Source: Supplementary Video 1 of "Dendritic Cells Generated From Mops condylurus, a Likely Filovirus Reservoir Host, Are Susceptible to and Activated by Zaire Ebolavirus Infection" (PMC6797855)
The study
The authors grow dendritic cells from bone marrow of wild-caught Angolan free-tailed bats (Mops condylurus), using growth factors and antibodies made for other mammals, and study how these cultures respond to Ebola virus.

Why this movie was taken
It is part of the basic description of the cultures. Thawed bone marrow cells were grown with GM-CSF and IL-4 (recombinant equine proteins, according to the methods) and imaged after 10 days. No infection or stimulation is mentioned for this movie. It is a single greyscale transmitted-light view with no fluorescent marker, so grey levels do not report any molecule. The cultures are mixed: besides dendritic-like cells they may contain macrophages and stromal cells, and no label says which cell is which. One image every 10 s; the caption says 20 frames, the file has 19, so about 3 min. No clock is printed. Scale bar 200 µm.

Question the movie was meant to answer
What do the cells in these cultures look like, and what, if anything, do they and their surfaces do over a few minutes?

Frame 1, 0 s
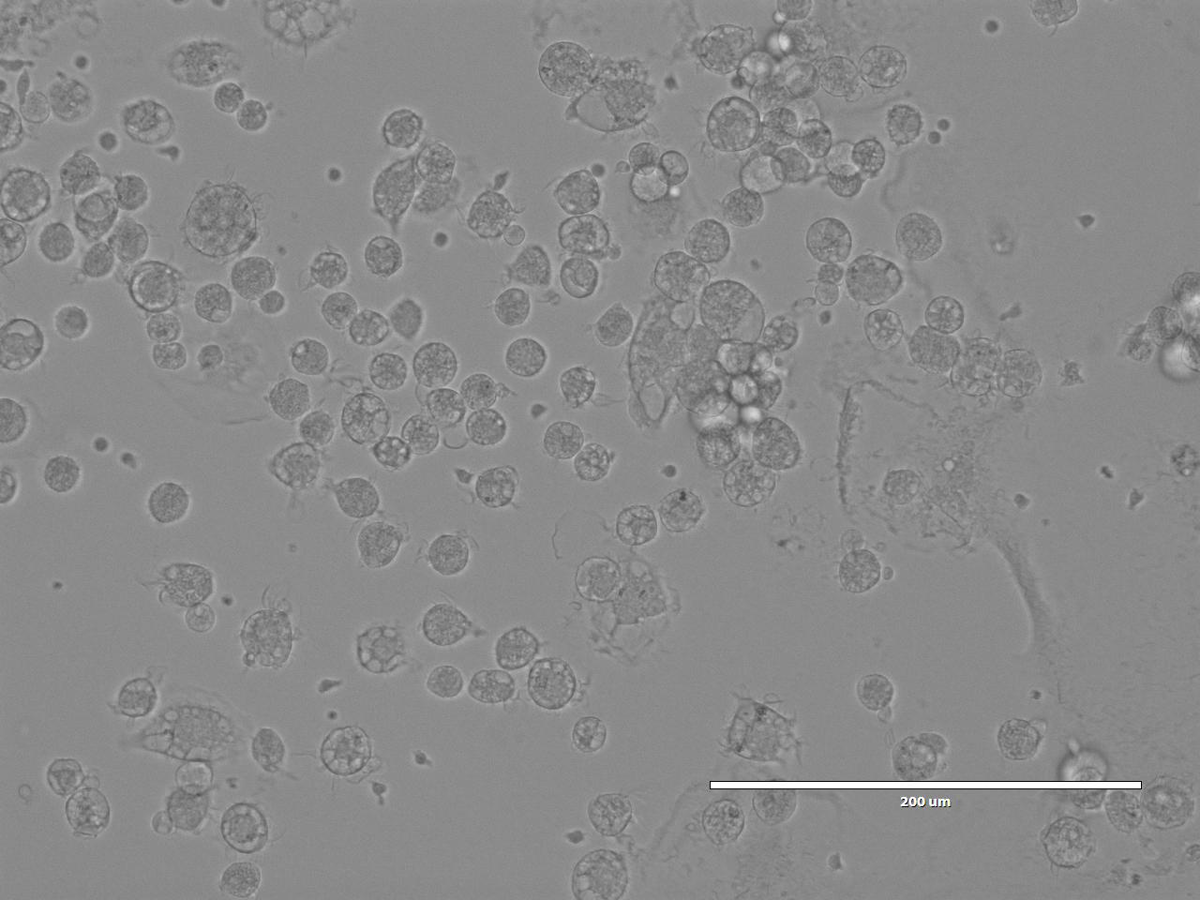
After ten days in GM-CSF and IL-4, bat bone marrow cells form a mixed, mostly rounded culture. In other mammals, GM-CSF keeps myeloid precursors alive and dividing, while IL-4 steers them away from macrophages and toward dendritic cells. Such cells sample their surroundings with actin-driven ruffles and thin processes and take up fluid and particles. In another bat, the black flying fox, the same two cytokines gave large, granular cells with a rough membrane and no typical dendritic shape (PMC5146944), so round cells here do not argue against a response to the equine proteins.

Most cells are round, roughly 12–25 µm across, and many have granular or vacuole-filled cytoplasm, which fits active endocytosis but could also reflect stress. Some bear fine spikes or short veils, the surface expected of dendritic cells, although macrophages can look alike. Several carry a clear, nearly empty sphere about 10 µm wide, perhaps a large bleb, a shed vesicle or a dying neighbour. Others sit in piled clusters rising out of focus. A few cells have flattened onto the substrate; the largest, beside a cluster, spreads a very thin sheet with a long tapering tail and is probably a stromal cell or a well-spread macrophage. Small dark, angular bodies between the cells may be debris or remnants of cells lost after thawing.

One frame cannot show motion. Over the next three minutes, ruffling or probing should be detectable, while substantial migration or differentiation is less likely.

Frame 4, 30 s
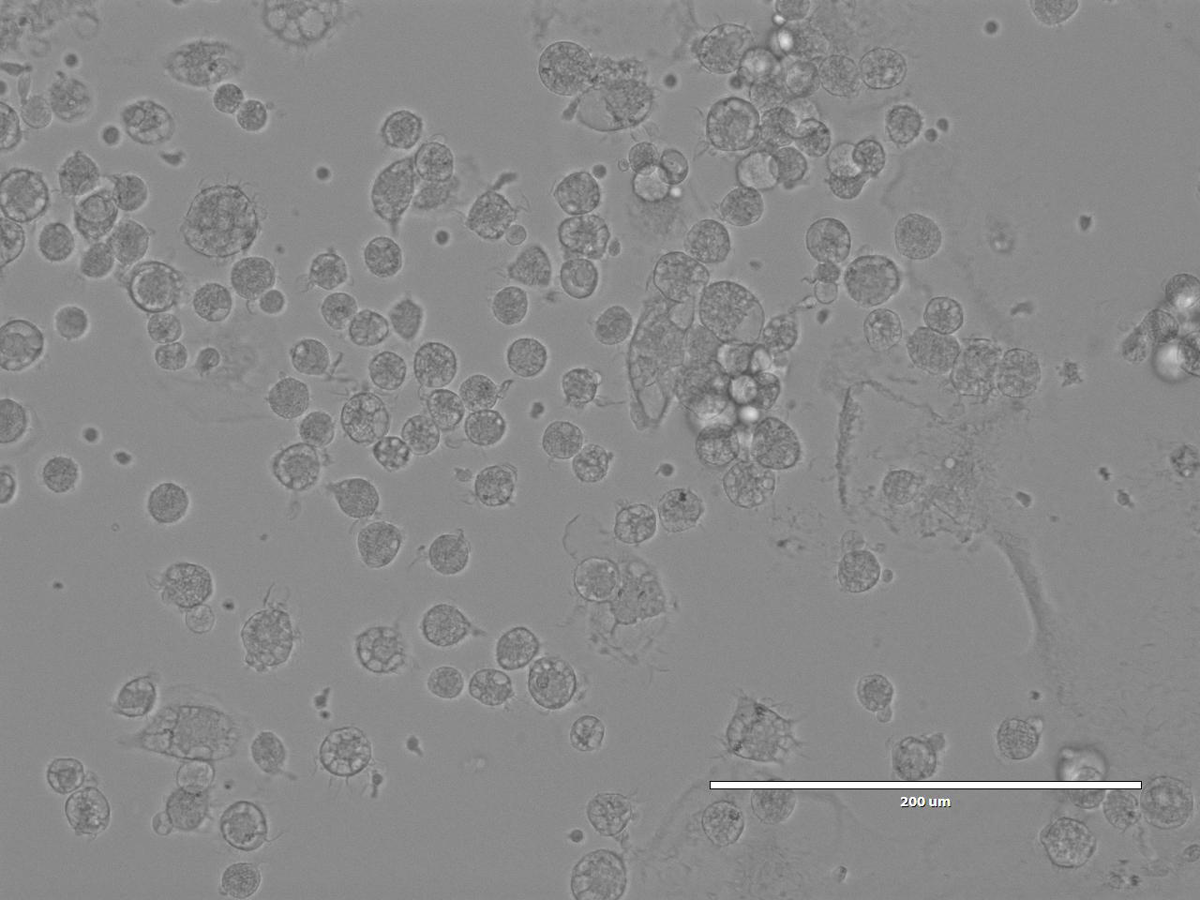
The cells keep their positions while their edges are reshaped within tens of seconds, so the surface activity anticipated at the start is present. A long, hair-thin process beside a flattened cell in the lower middle of the field shifts its curve. A vacuole-filled cell near the lower left loses a looped veil within about 20 s, leaving several straight spikes on the same side. Its larger spiky neighbour keeps its long spikes but reshapes a knob at its base. This speed fits actin polymerising and retracting within filopodia or folding veils, probably as the cells sample their surroundings. Processes swaying in and out of focus could contribute, and macrophages do the same.

The large spread cell keeps its folded margin in place, consistent with firm adhesion there, while its tail has slid sideways by about 1 µm, too little yet to interpret.

The piled cluster at the right edge moves nearly 3 µm inward together, so its cells stay joined but are weakly anchored; passive drift is as likely as traction. Many small dark bodies drift or tumble, which favours loose debris or residual red blood cells over attached remnants.

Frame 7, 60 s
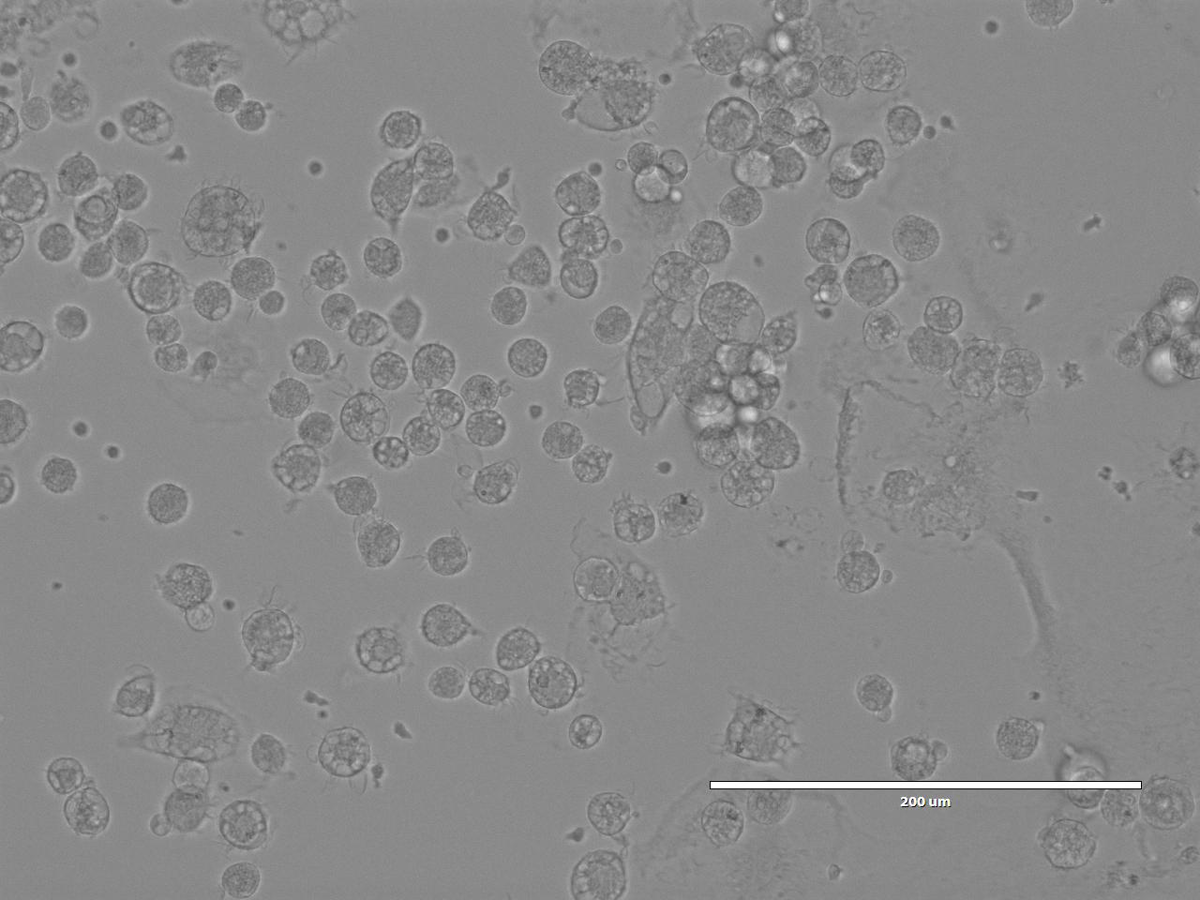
The cells are still probing in place. Just right of centre, a small dark cell bearing a clear sphere about 11 µm wide meets a bright body that lay beside it on a thin beaded thread from the vacuolated cell at the edge of the central cluster. Between 50 and 60 s the body presses against or over the sphere, the thread is no longer visible, and its source cell keeps only a pointed tip. The thread may have broken, been withdrawn or left focus. The sphere itself has not changed since the start, so this is contact with something from outside rather than fresh blebbing. The dark cell's own thin process curls into a small lobe over the same time, probably actin-driven.

Elsewhere, a pointed process on a round cell left of centre shortens to a knob, and two spikes on the vacuole-filled cell near the lower left join into a narrow loop, as if webbed by a thin veil.

The large spread cell keeps its folded margin, but its tail has now slid sideways by about 2 µm, away from that margin.

The clustered cells at the right edge move about 3 µm further inward and down together, while some nearby dark bodies tumble the other way. That weakens uniform bulk flow, and bodies this size could wander this far by Brownian motion. Local currents or a tether outside the field could still move the cluster.

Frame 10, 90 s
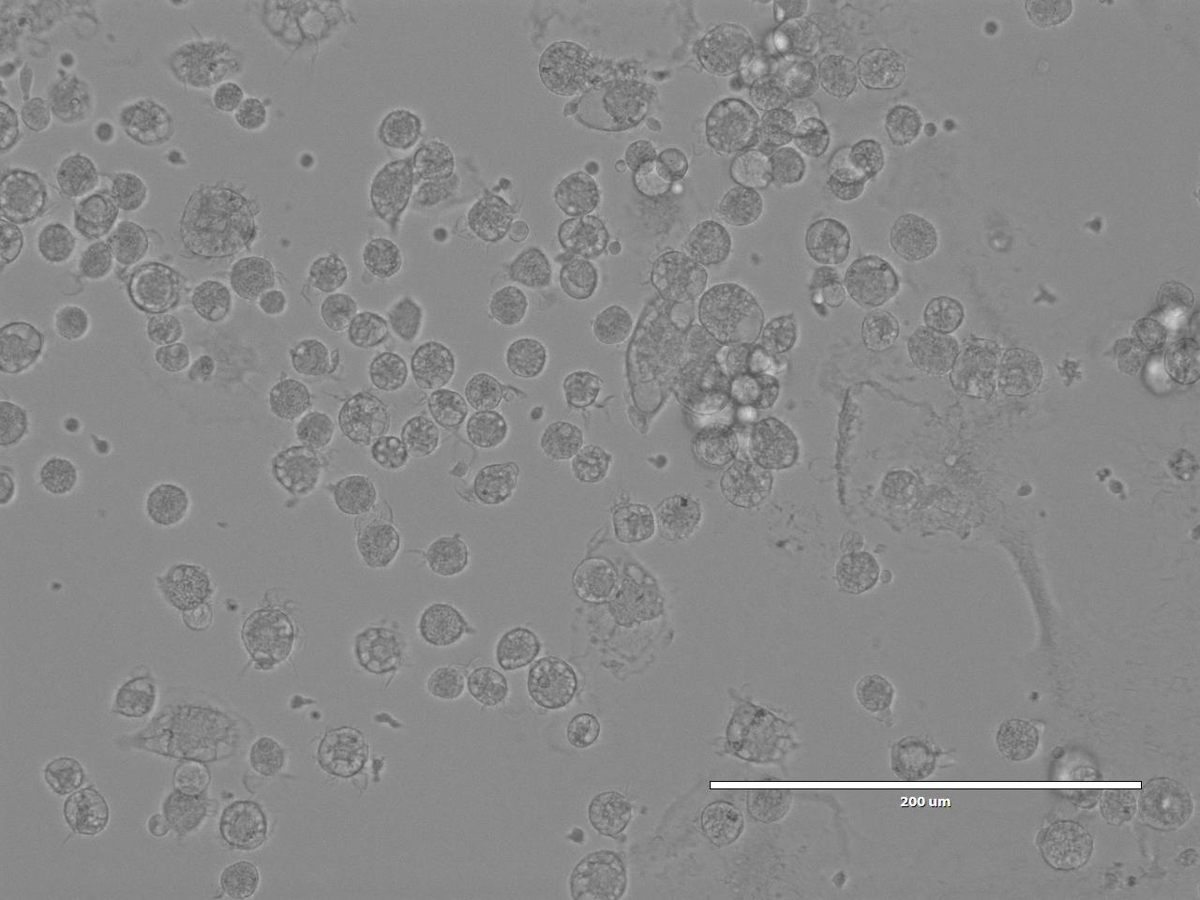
The cluster at the right edge keeps moving the same way, about 4 µm further inward and down, its cells holding their arrangement. It has gathered speed, from about 5 to 8 µm/min, along a course too directed for Brownian motion of so large an aggregate, and the star-shaped body beside it hardly moves, so local bulk flow is also less likely. The outermost cell changes from an oval into a two-lobed shape with a pointed process on its free side. That cell may be pulling the others along, but a tether or adherent cell outside the field could do the same.

The small cell right of centre keeps its clear sphere unchanged. Ordinary blebs are drawn back over about 1–2 min once a new actin cortex forms (PMC4632591), so a sphere stable for 90 s favours a bleb that is not being repaired or a separate vesicle or cell; its bright neighbour now lies against a dark fragment.

Left of centre, a round cell raises a thin looped veil about 10 µm long across the gap to its neighbour, the largest new ruffle of this interval. The long process beside the flattened cell in the lower middle is now a pointed loop close to a round cell.

The spread cell's folded margin stays fixed while its tail slides on, about 3.5 µm from where it began.

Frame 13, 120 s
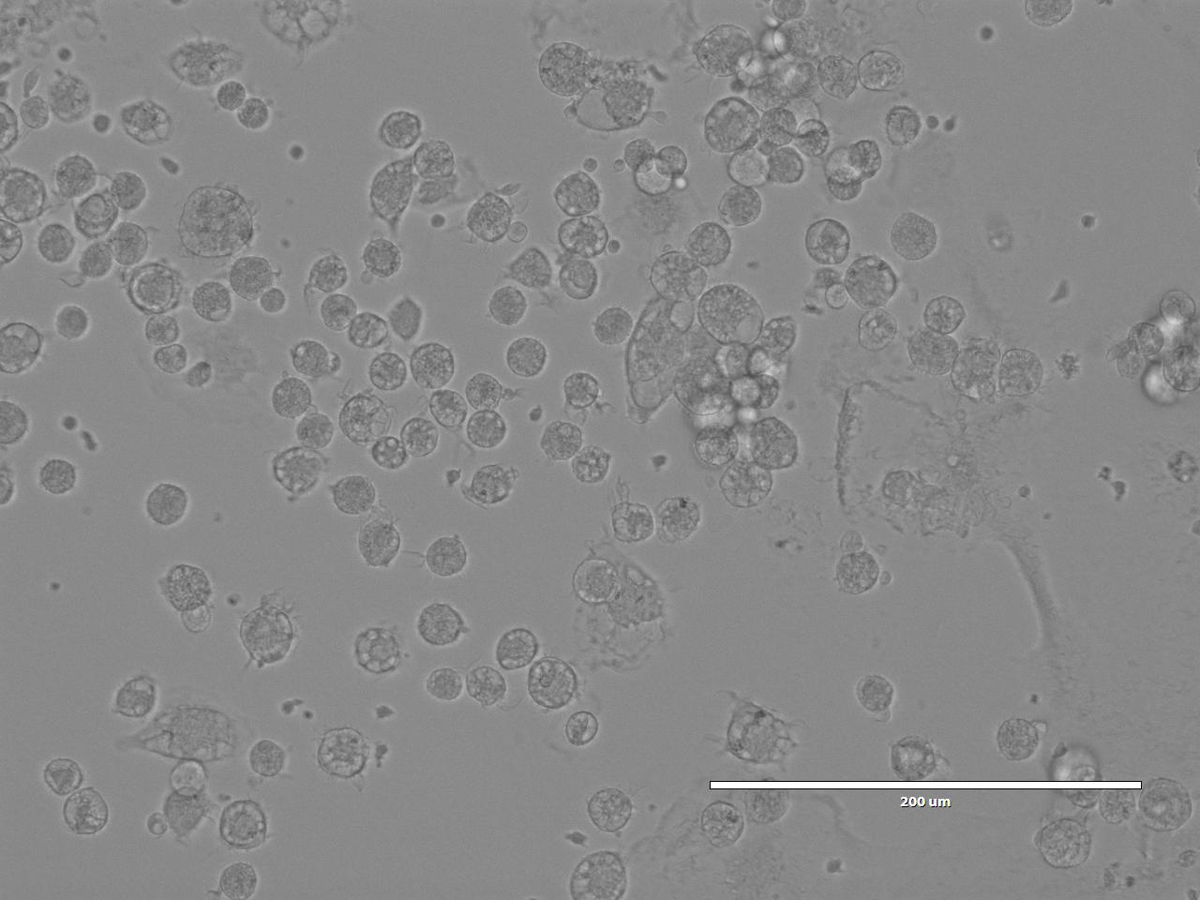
The cluster at the right edge is now shifting shape as well as position. Its cells have moved about 3–5 µm further, mostly downward, with little of the earlier inward component. The middle cell edges inward while those above and below shift slightly the other way, so the cells stay joined by contacts loose enough to allow small rearrangements. The outermost cell's upper lobe has become a flap angled away from its rounder lower lobe. Without sustained inward movement, the case for this cell pulling the cluster weakens; rolling or settling of a poorly anchored aggregate is at least as likely.

Below the central cluster, a vacuole-filled round cell has pushed out a branched, stalked protrusion about 11 µm long, probably actin-supported, while the veil raised left of centre is folding down. The elongated cell beside the central cluster has begun to blunt and shorten its tapered lower end, by about 3 µm.

The small cell right of centre still carries its clear sphere. The bright body beside it moves away and changes from bright to pale and flattened, as a loose fragment does when it tumbles through focus.

The large spread cell's folded margin remains fixed, but its tail has slid nearly 5 µm sideways, both edges together. The tail is therefore not held along its length as the fold is.

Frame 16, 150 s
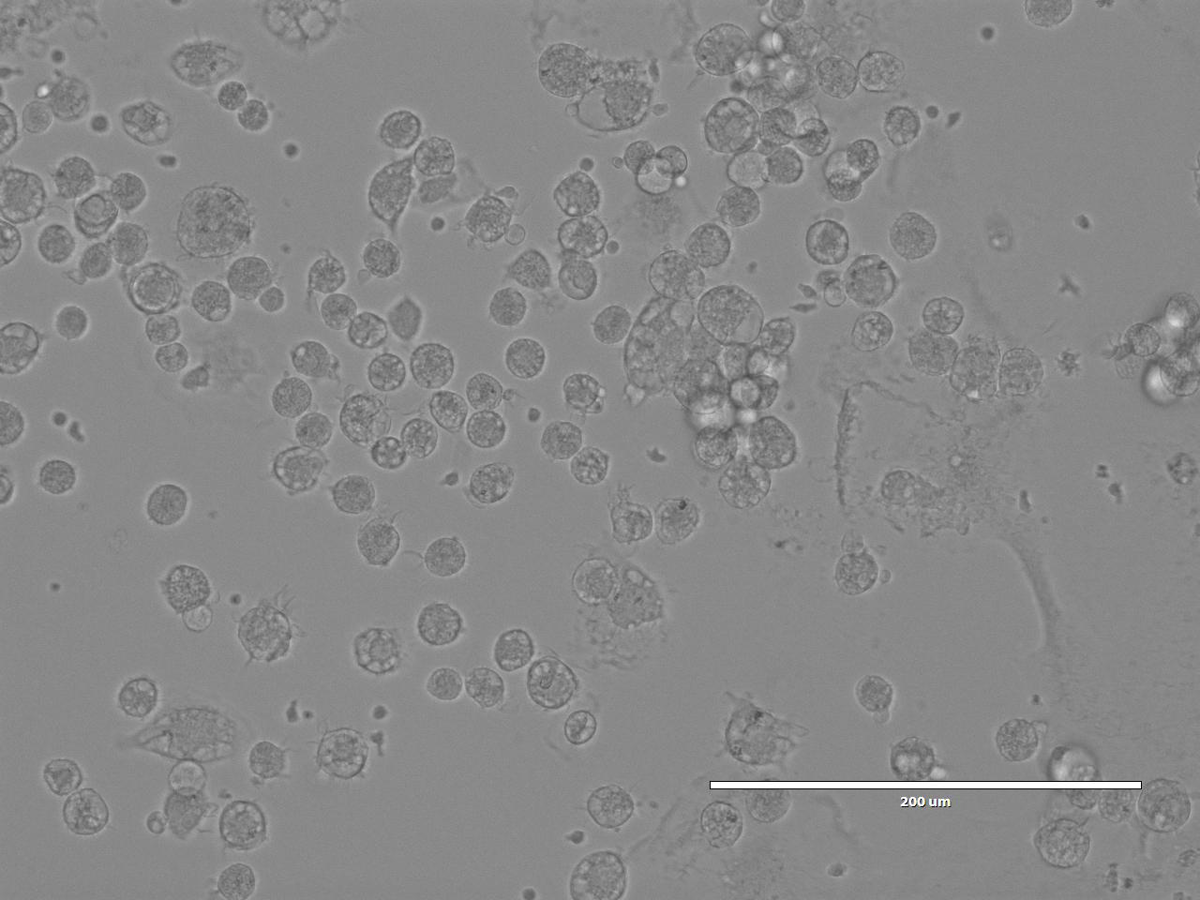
The elongated cell beside the central cluster now pulls in its tapered lower end by roughly 8–10 µm in 30 s, mostly after 130 s, leaving a bright, swollen lobe at the ragged tip. That fits local loss of adhesion with contraction, the freed end rounding up off the substrate.

The cluster at the right edge is now mainly rearranging. Its top cell slides outward and down and a lower cell moves inward and down, each by about 2–3 µm, while the out-of-focus cell beneath barely moves. Cells on opposite sides going opposite ways fits an aggregate turning on a weak anchor, and further weakens the idea of one cell towing it. The outermost cell's flap narrows into several finger-like folds reaching away from the cluster as its rounder lobe fades. This is probably an actin-supported veil folding, though tilt out of focus could contribute.

The spiky cell near the lower left turns a fuzzy tuft into long, straight spikes, while its vacuole-filled neighbour withdraws its narrow loop by about 140 s. Probing therefore rises and falls on each cell independently.

The small cell's clear sphere is unchanged. The large spread cell's tail has now slid about 6 µm, steadily at a little over 2 µm/min, while its folded margin stays put; the cell may be drawing in one side or shifting that side across the substrate.

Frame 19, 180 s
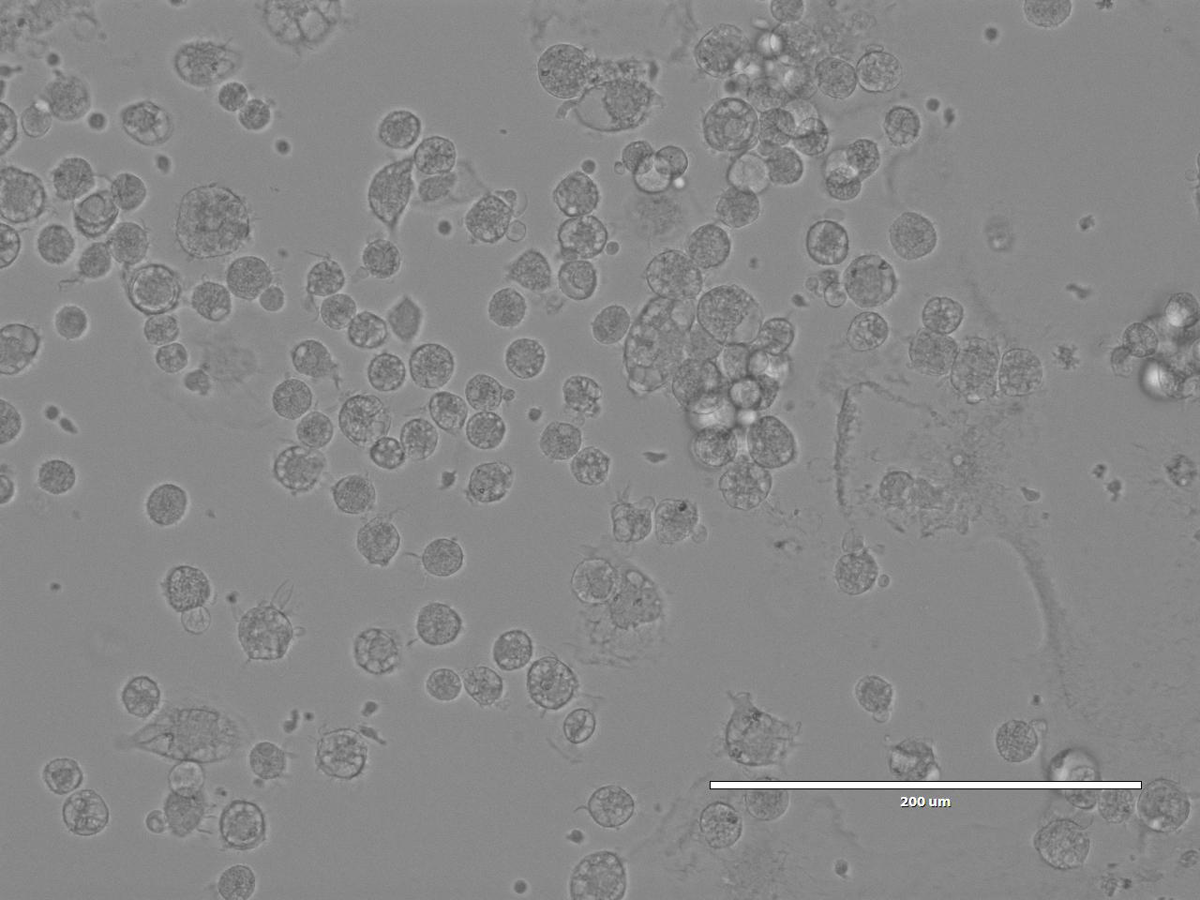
Below the central cluster, two neighbouring round cells each push out a clear, rounded lobe between 160 and 170 s, about 5 µm wide at first and 6 µm or more by 180 s. Such rapid, smooth swelling fits blebs, membrane lifted from the cortex by fluid pressure. It can occur in healthy or injured cells, and the movie ends before showing whether the lobes retract.

Other cells refold their surfaces while their bodies stay put. On the outermost cell of the right-edge cluster, the outward folds draw in and by 180 s form a curved lobe against the cell, fitting a thin veil folding back, although tilting could produce part of the change. The cluster's top cell barely moves and its middle cell shifts only about 1 µm, so travel has nearly stopped; deeper cells still change focus, consistent with slow turning. The spiky cell near the lower left ends with a long double process above and a small closed loop at its side. The ragged cell near bottom centre shortens its side fringe and shows a pointed flap above.

The elongated cell draws its tip in by about 4 µm more, and its swollen lobe flattens against the rounded end.

The large spread cell's fold is still fixed, but its tail has slid about 7 µm. Surface remodelling dominates over migration across the culture. That fits environmental sampling by dendritic cells or macrophages, but neither uptake nor cell identity is shown.

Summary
A mixed population of bat marrow cells is present after ten days in GM-CSF and IL-4. Most are rounded, some are spiky or veiled, and a few are flattened. Over three minutes, many of them remodelled their surfaces in place, probably by assembling and withdrawing actin-supported processes. A vacuole-filled cell near the lower left lost a looped veil within 20 s, formed a narrow loop by 60 s and withdrew it by about 140 s; its spiky neighbour kept reshaping spikes throughout. The outermost cell of the right-edge cluster extended folds outward by 150 s, then had a rounded lobe against its body at 180 s. Two neighbouring round cells below the central cluster put out clear blebs between 160 and 170 s.

Adhesion differed between cells and within one cell. The large spread cell kept its folded margin within about 1 µm, yet its tail slid sideways about 7 µm at a steady rate of a little over 2 µm/min. The elongated cell beside the central cluster withdrew its lower tip by about 15 µm, mostly after 130 s. The right-edge cluster travelled about 15 µm, 10 µm of it by 90 s, then mostly rearranged. No cell visibly divided or crossed the field.

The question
The movie answers this partly. It shows clearly that the cultures contain round, granular or vacuole-filled cells, mostly 12–25 µm across with some larger, along with spiky or veiled cells, cells bearing clear spheres, loose clusters and flattened cells (0 s). It also shows that their surfaces are active: spikes, loops, flaps and veils change within tens of seconds while most bodies stay put (compare 0, 60, 90, 150 and 180 s). Focus changes and swaying may explain some small differences, but not the elongated cell's retraction (90 to 180 s) or the tail's sideways slide (0 to 180 s), since nearby cells moved less than 1 µm. The movie does not show which cells are dendritic, whether they take anything up, or whether the cytokines caused this behaviour, since no control is included.

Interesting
First, the elongated cell withdrew its tip late and fast, while the neighbouring spread cell slid its tail slowly and evenly with its fold held still. This could mean adhesions let go locally under myosin tension, suddenly in one cell and gradually in the other. I am confident of both movements, not of their cause. Imaging paxillin and actin, with and without myosin inhibition, would test it.

Second, the right-edge cluster speeded up, then nearly stopped as its cells shifted in different directions. It may be a weakly anchored aggregate turning or settling. Confidence in the movement is high; in active traction, low. A wider field with tracer beads and fixed-cell controls would separate flow from traction, and integrin blocking would test anchorage.

Third, clear lobes came in two kinds. The sphere on a small cell right of centre was there at 0 s and stayed unchanged to 180 s, longer than the 1–2 min over which blebs usually retract (PMC4632591), whereas the two lobes below the central cluster appeared within 10 s. The first may be an unrepaired bleb, a vesicle or a dying neighbour; the second are probably true blebs, of unknown fate. Confidence in the timing is high, in injury low. Annexin V and a membrane-impermeant dye during longer imaging would distinguish dying cells from healthy blebbing ones.

